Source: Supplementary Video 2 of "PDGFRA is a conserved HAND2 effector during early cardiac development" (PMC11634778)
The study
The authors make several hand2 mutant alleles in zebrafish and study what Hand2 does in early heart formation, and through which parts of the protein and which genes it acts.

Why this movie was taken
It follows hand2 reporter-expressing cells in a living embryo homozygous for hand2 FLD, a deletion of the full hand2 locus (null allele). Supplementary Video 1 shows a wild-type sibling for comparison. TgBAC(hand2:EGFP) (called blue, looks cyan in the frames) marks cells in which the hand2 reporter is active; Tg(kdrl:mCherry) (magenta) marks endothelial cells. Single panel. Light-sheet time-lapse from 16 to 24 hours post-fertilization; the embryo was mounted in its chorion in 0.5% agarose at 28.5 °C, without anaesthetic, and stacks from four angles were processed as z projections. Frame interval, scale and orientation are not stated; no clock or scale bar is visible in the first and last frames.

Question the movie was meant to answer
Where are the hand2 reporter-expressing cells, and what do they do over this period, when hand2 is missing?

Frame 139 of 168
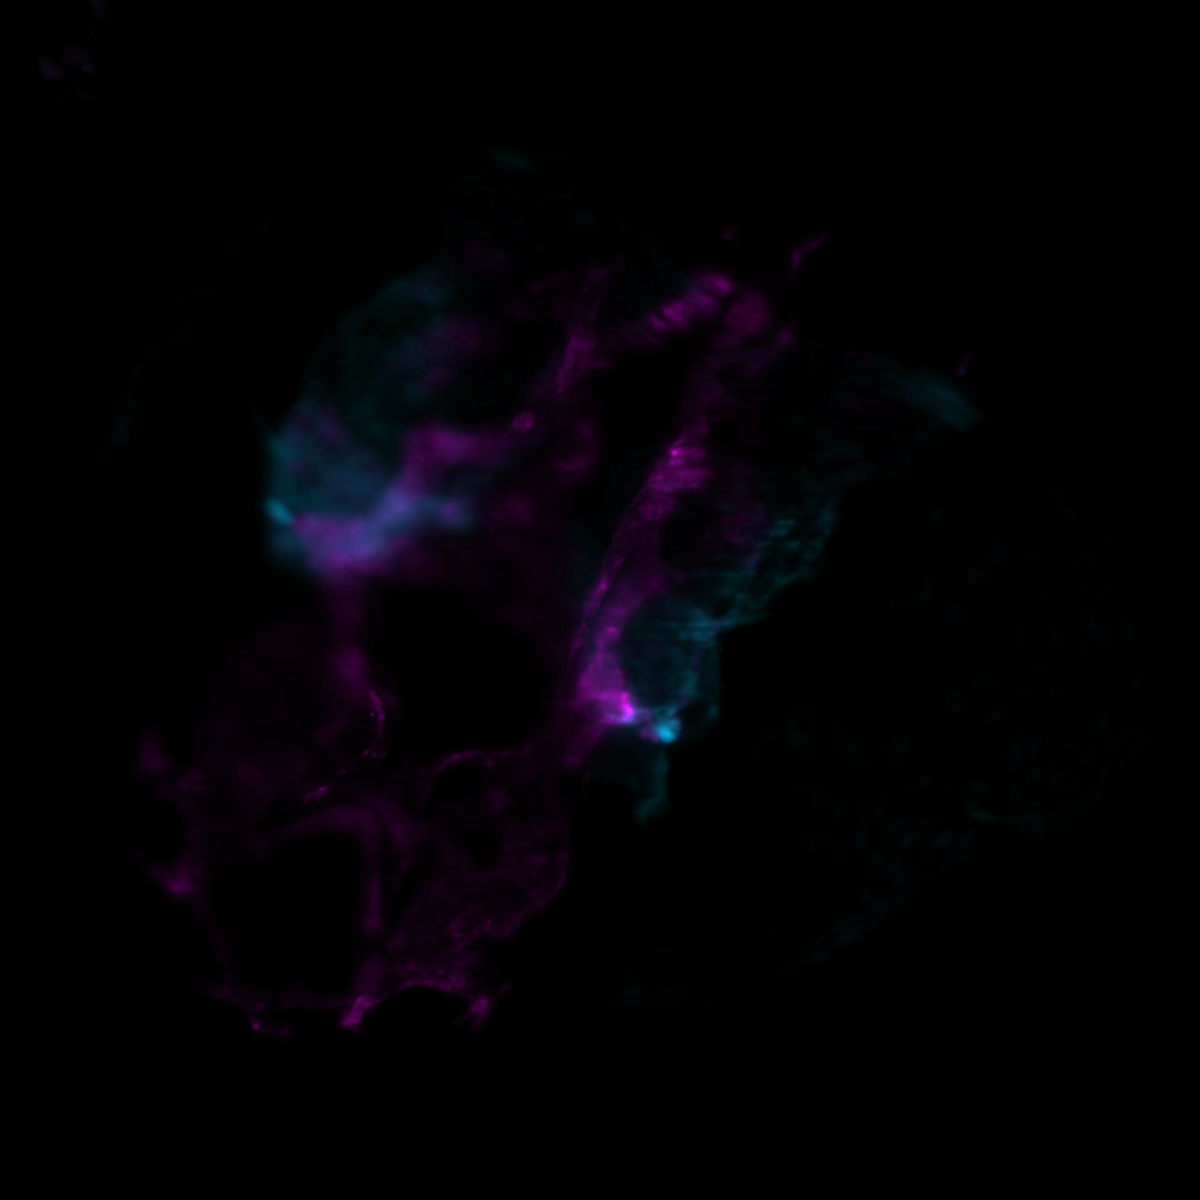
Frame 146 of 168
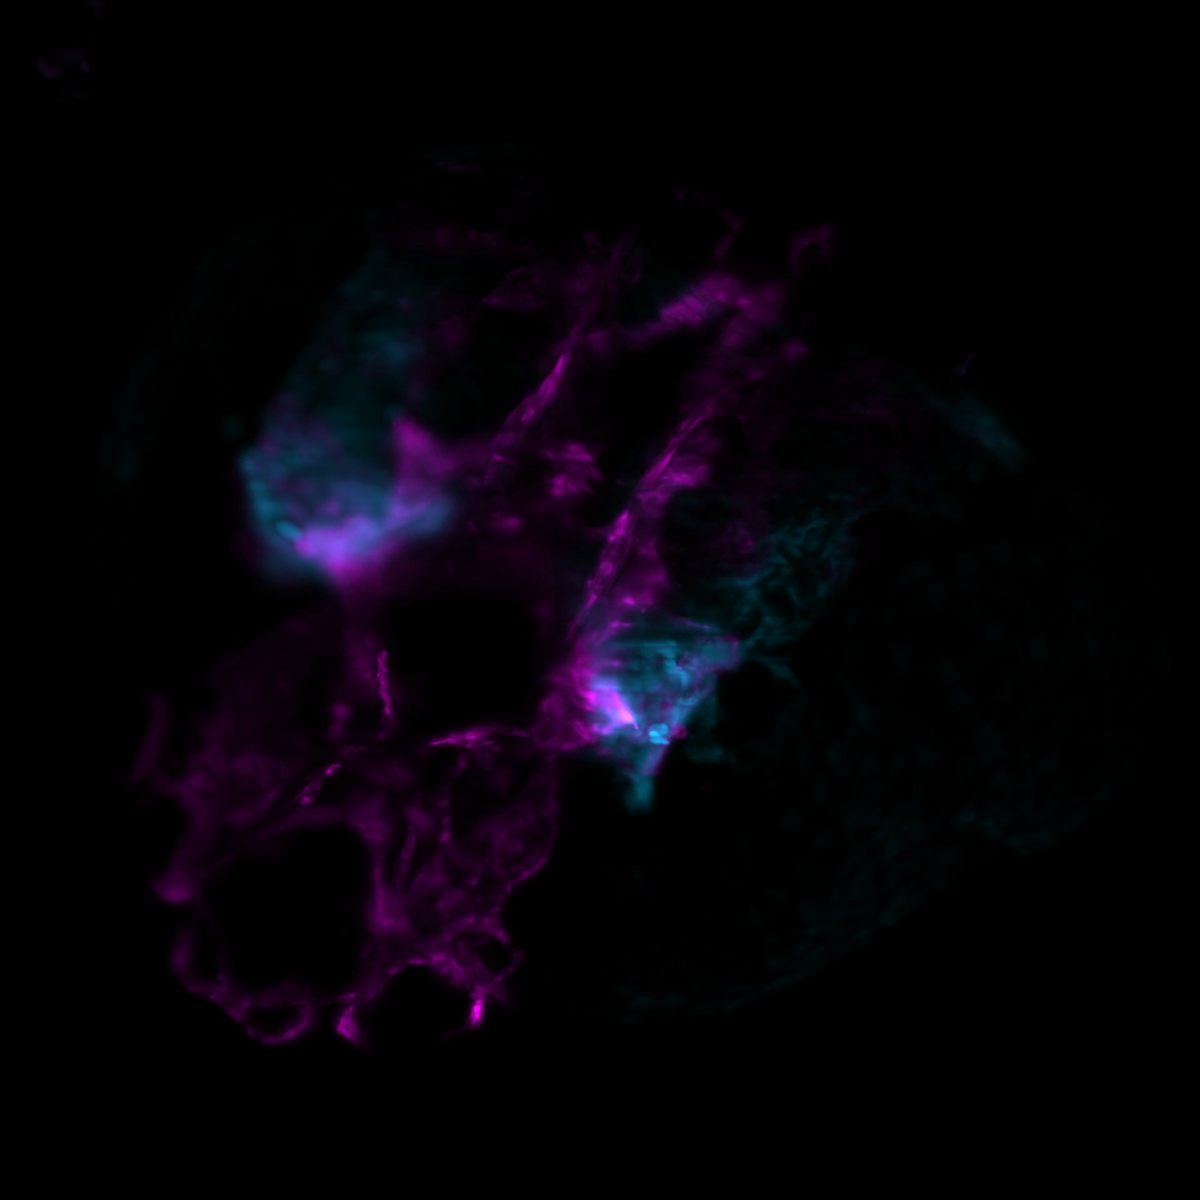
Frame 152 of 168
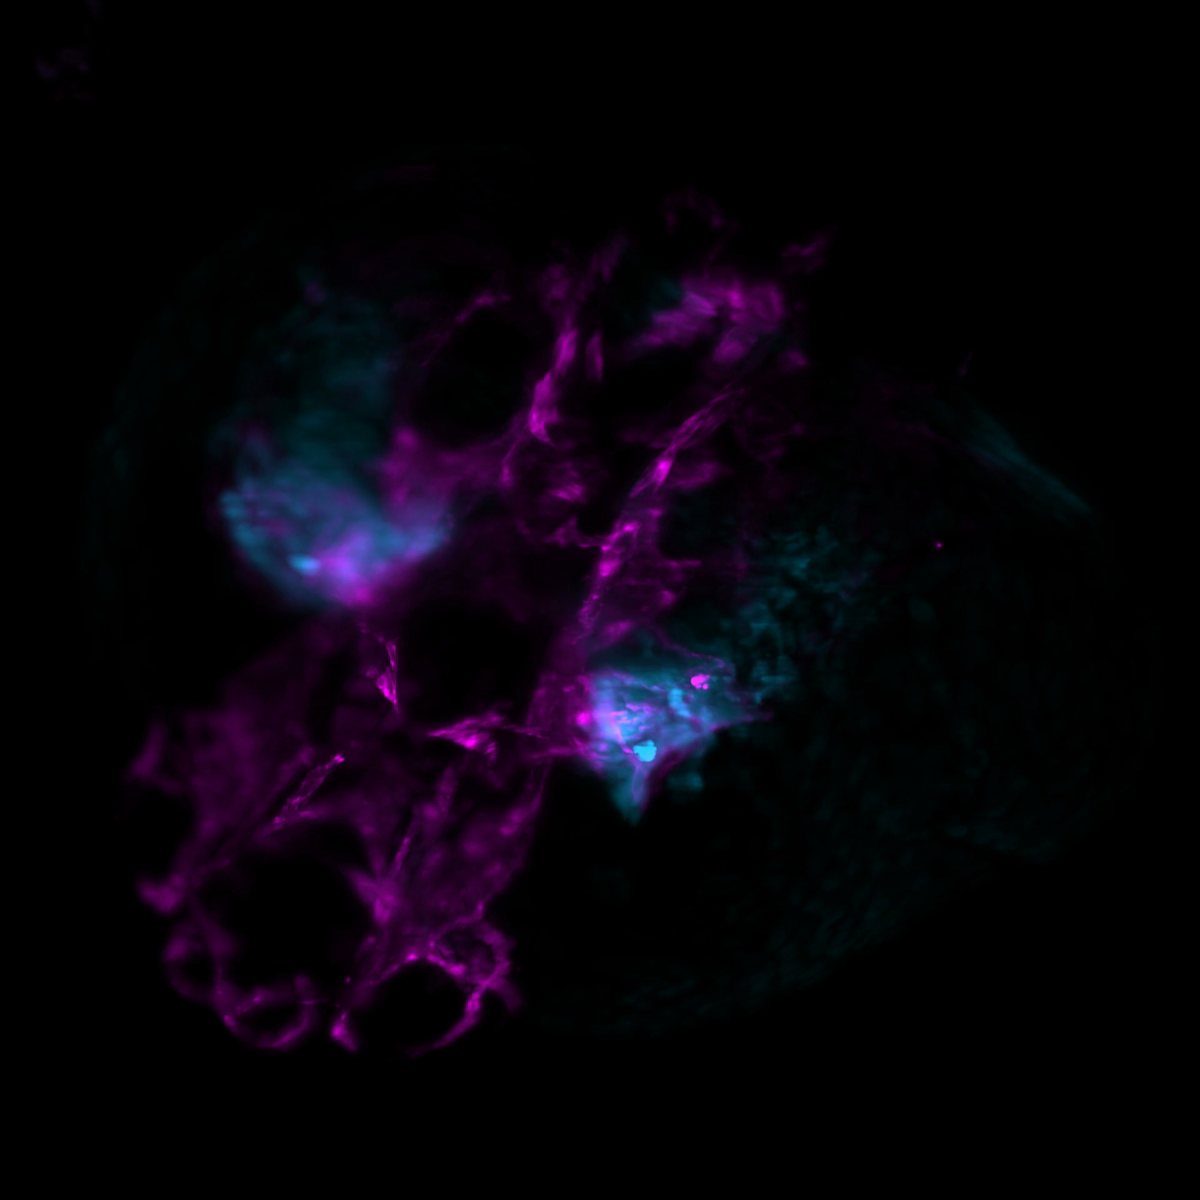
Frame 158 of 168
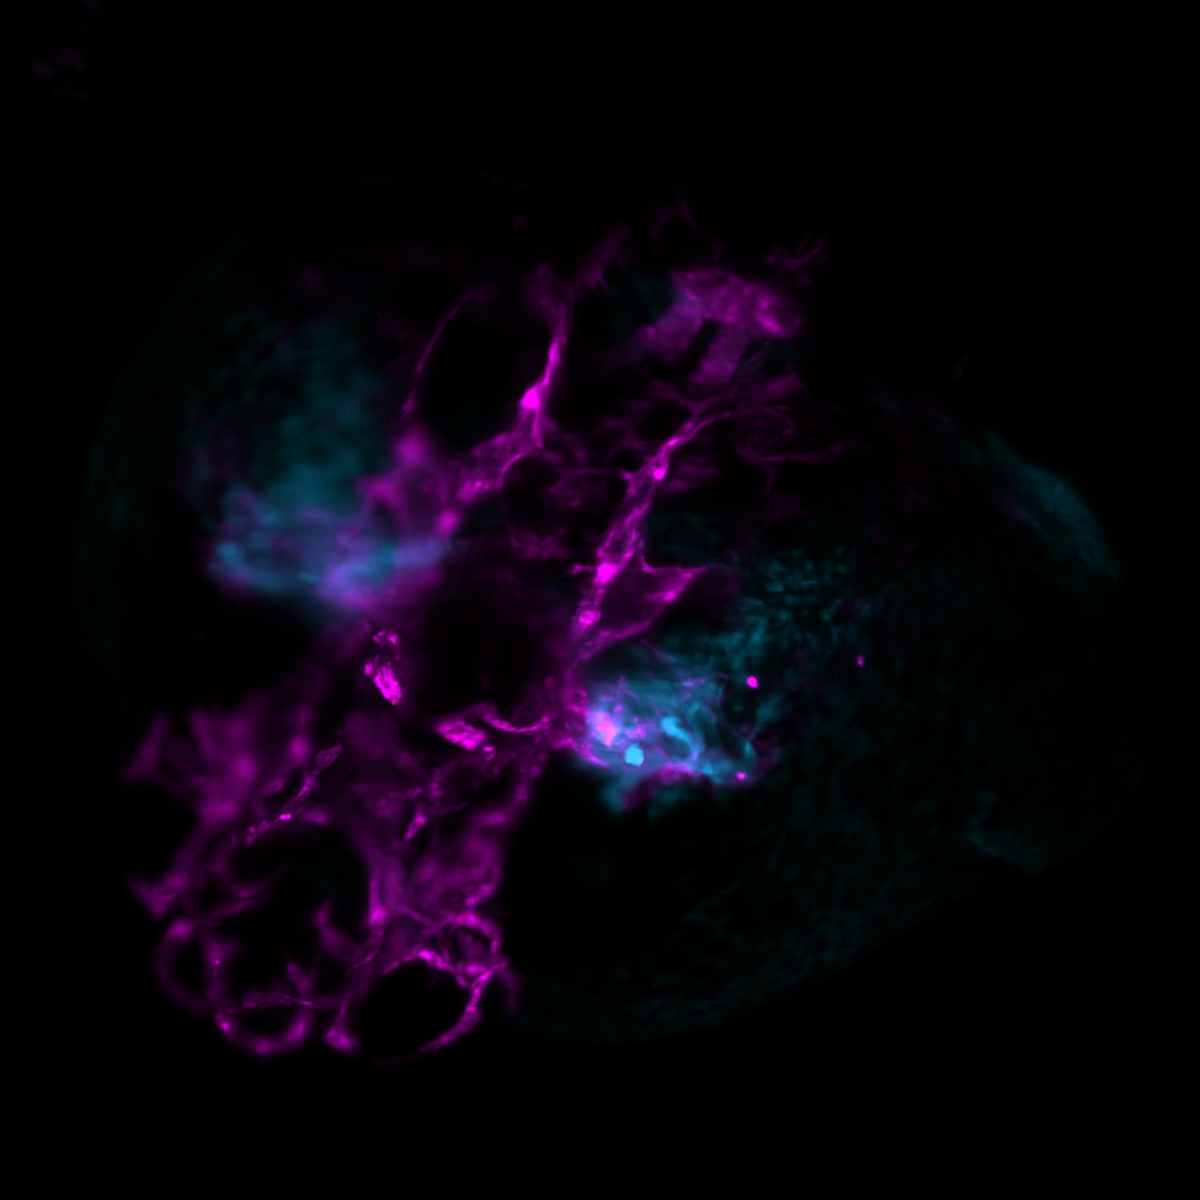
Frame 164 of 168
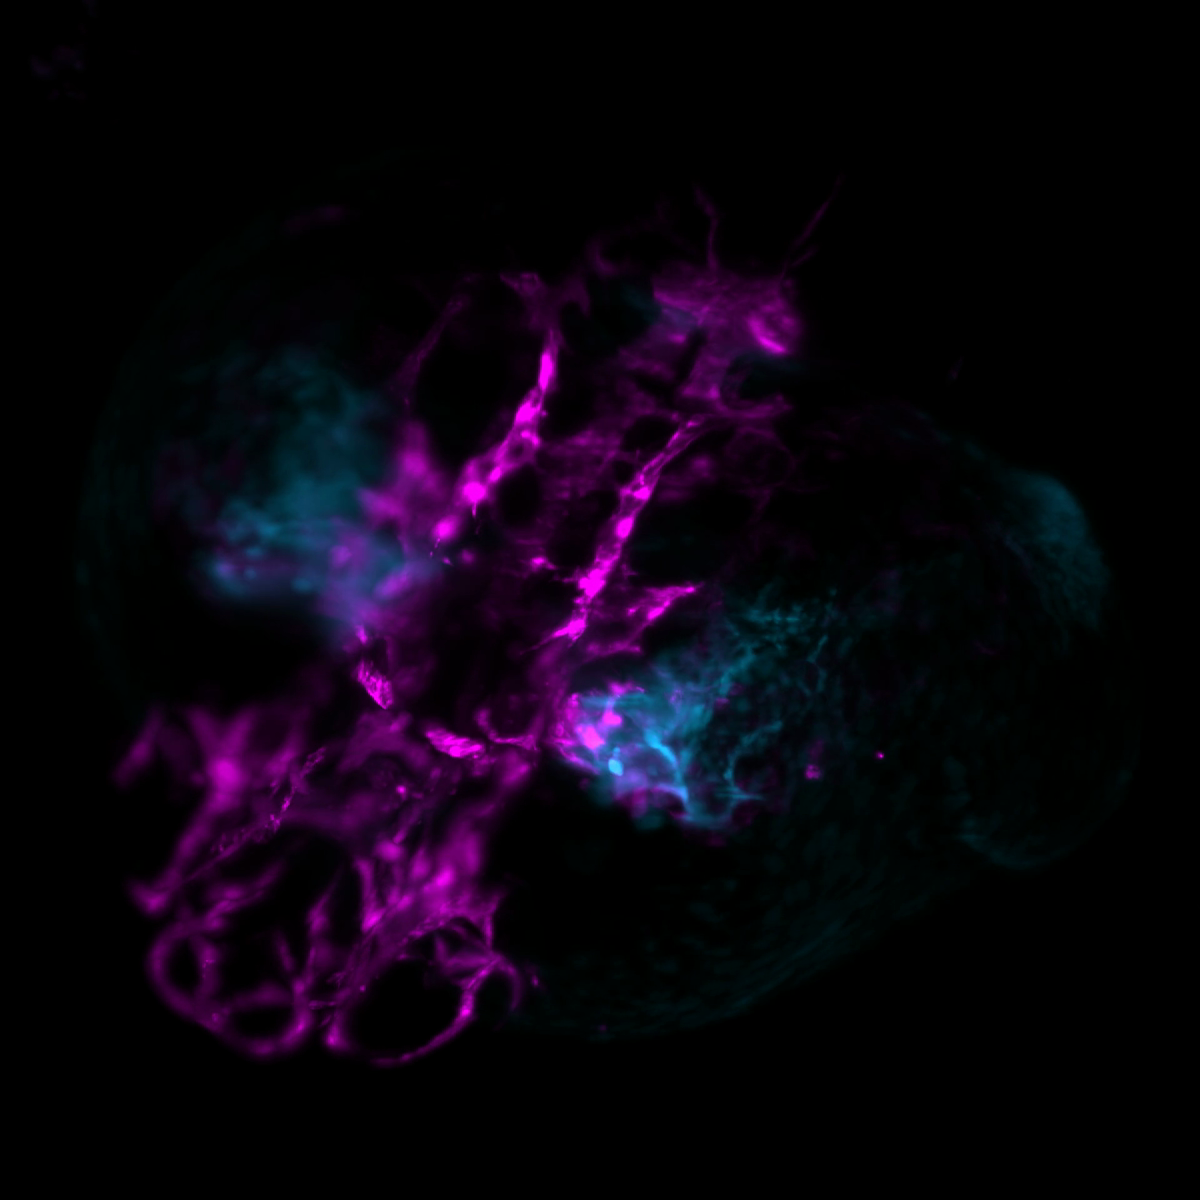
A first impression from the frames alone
Endothelium collects, loosens, regroups and reconnects at an unfused core. Seen: a kdrl-positive wedge overlaps the core, loosens near frame 152, gathers into a patch near 158, resolves into rounded bodies near 164 and becomes a strand by 168. Known: endocardial precursors normally accompany the myocardial fields toward the midline. Inference: they may be repeatedly attracted to displaced myocardium, making a one-sided substitute for the midline endocardial cluster. Some core cells could instead have gained kdrl expression without Hand2, which projection cannot exclude.

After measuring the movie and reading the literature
Vessel-lining cells stay beside unfused heart rudiments
In one fish embryo lacking hand2, vessel-lining cells stay against both unfused heart rudiments; the reported loosening is a shallow two-frame dip, the reported reconnection cannot be tested, and a second vessel-cell layer spreads outward over one rudiment.

First, what could not be tested: where the kdrl cells come from, whether they are attracted, their depth, and whether they are endocardium. Flow tracking failed, and the movie is a projection.

A zebrafish heart normally forms when two muscle fields meet at the midline around endocardial precursors that arrive first. In this hand2 null embryo the fields stay apart. The first reader saw endothelium collect, loosen, regroup and reconnect at one core, and proposed repeated attraction to displaced muscle.

The patch is real, but it was already forming at the medial edge by frames 118-124, and both cores have one (2 of 2 sides). The loosening is real but slight: concentration dips 10-15% for two frames, 151-152, and recovers by 154-155, with a second small dip at 157 and a rise at 158-161. The dip is bigger than in three control patches, and a synthetic loosening is detected similarly. I first called it noise; that was wrong. Frame 152 also carries row-wise streaks, so movement during the stack may add to it. One shallow dip in one patch is not a repeated cycle. Reconnection cannot be judged: patch and cord are joined in 29 of 29 frames 140-168, but so are random bright points.

In the wild-type sibling a patch on the EGFP cells becomes the midline cluster, so contact with the muscle field needs no mutant mechanism.

A second change was not in the claim. At 140-142 a kdrl arc appears on the right core's lateral rim, separated by a dark gap, and becomes a sheet over the yolk. The gap is seen on 1 of 2 sides. Wild type also grows lateral kdrl sheets with round bodies. I favour ordinary lateral endothelium over a displaced core (inference), though the mutant sheet comes earlier and outlines the core. Endocardial wrapping remains possible. So does conversion of reporter cells, since the paper finds a larger endothelial share in mutants: strong co-expression is disfavoured, but weak or membrane co-expression is not excluded.

The paper reports failed midline migration, endothelial expansion and npas4l rescue; passages read do not describe kdrl cells in this video. Misplaced endocardium with abnormal fusion is known in pdgfra mutants. One embryo, no marker: a new case of a known kind. Optical sections with nfatc1 and photoconversion of cord cells before frame 138 would decide it.

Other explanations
1. Repeated attraction of endocardium to displaced myocardium, about 8%. For: contact with the core; a dip and recovery exceeding controls. Against: the dip is only 10-15%, 2 frames; both sides hold a patch throughout. The needed test, cell arrivals from the cord, failed (flow tracks left the field), so attraction is untested rather than disproved.
2. Core reporter cells gaining kdrl without Hand2, about 15% as contributor. For: the paper's scRNA-seq has endothelial/endocardial share about 4.3% in siblings and 10.7% in mutants (read off plot); the right arc first appears apart from the wedge. Against: fine-scale red/green correlation is -0.00 to 0.14. A positive control shows that adding 30% of the EGFP to red would give 0.23-0.35, but adding 10%, or an edge-only signal imitating a membrane reporter, gives only 0.05-0.21. So strong matching co-expression is disfavoured; weak or membrane co-expression is not excluded.
3. Endocardium wrapping each rudiment separately, about 20% for the sheet. For: arc outlines core at 140-147. Against: it goes on over the yolk.
4. Bleed-through or imaging artefact, about 2% for the patch; higher for the frame-152 streaks. Red at the brightest EGFP cell equals or is below its ring at 148 and 154 and equal at 158 (73.8 versus 72.3), but is above it at 142 (25.5 versus 13.3).

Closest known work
Nearest opened paper: PMC5374395 (passages). In pdgfra mutants flk1-positive endocardial precursors form a V instead of a ring at 20 hpf and myocardial fusion is abnormal. Same: endocardium misplaced with failed fusion. Differs: other gene, fixed embryos, endocardium still reaches the midline. Left as new: only the live appearance, in one hand2 null embryo, of kdrl patches at both unfused cores and a lateral sheet over one.
PMC11634778 (source, passages opened): same embryo and expanded endothelial share; kdrl behaviour not described in the passages read.
PMC9148566 (passages): normal endocardial arrival at midline by 15 somites, vascular cells stay lateral.
PMC10560569 (passages): endocardium guides angular movement of myocardial precursors; no lateral regrouping.
PMC8967825 (passages): hand2 reporter mesothelium, relevant to the EGFP net only.
PMC5132343 (search abstract only): Hand2 promotes veins in posterior mesoderm.
Searches on cardinal-vein sheets found no direct paper, so that identity rests on general knowledge.

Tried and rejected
My first verdict that the dip was within noise: withdrawn after checks. EGFP-mask concentration: mask area jumps about fourfold at 139-140, unusable early. Flow tracking: tracks left the field. Path continuity as evidence against reconnecting: withdrawn, since random bright points join equally. Correlation as evidence against any co-expression: narrowed to strong co-expression by its positive control. Vertical seam near x 590: no fixed column. No duplicate frames, largest step 6.4 px.

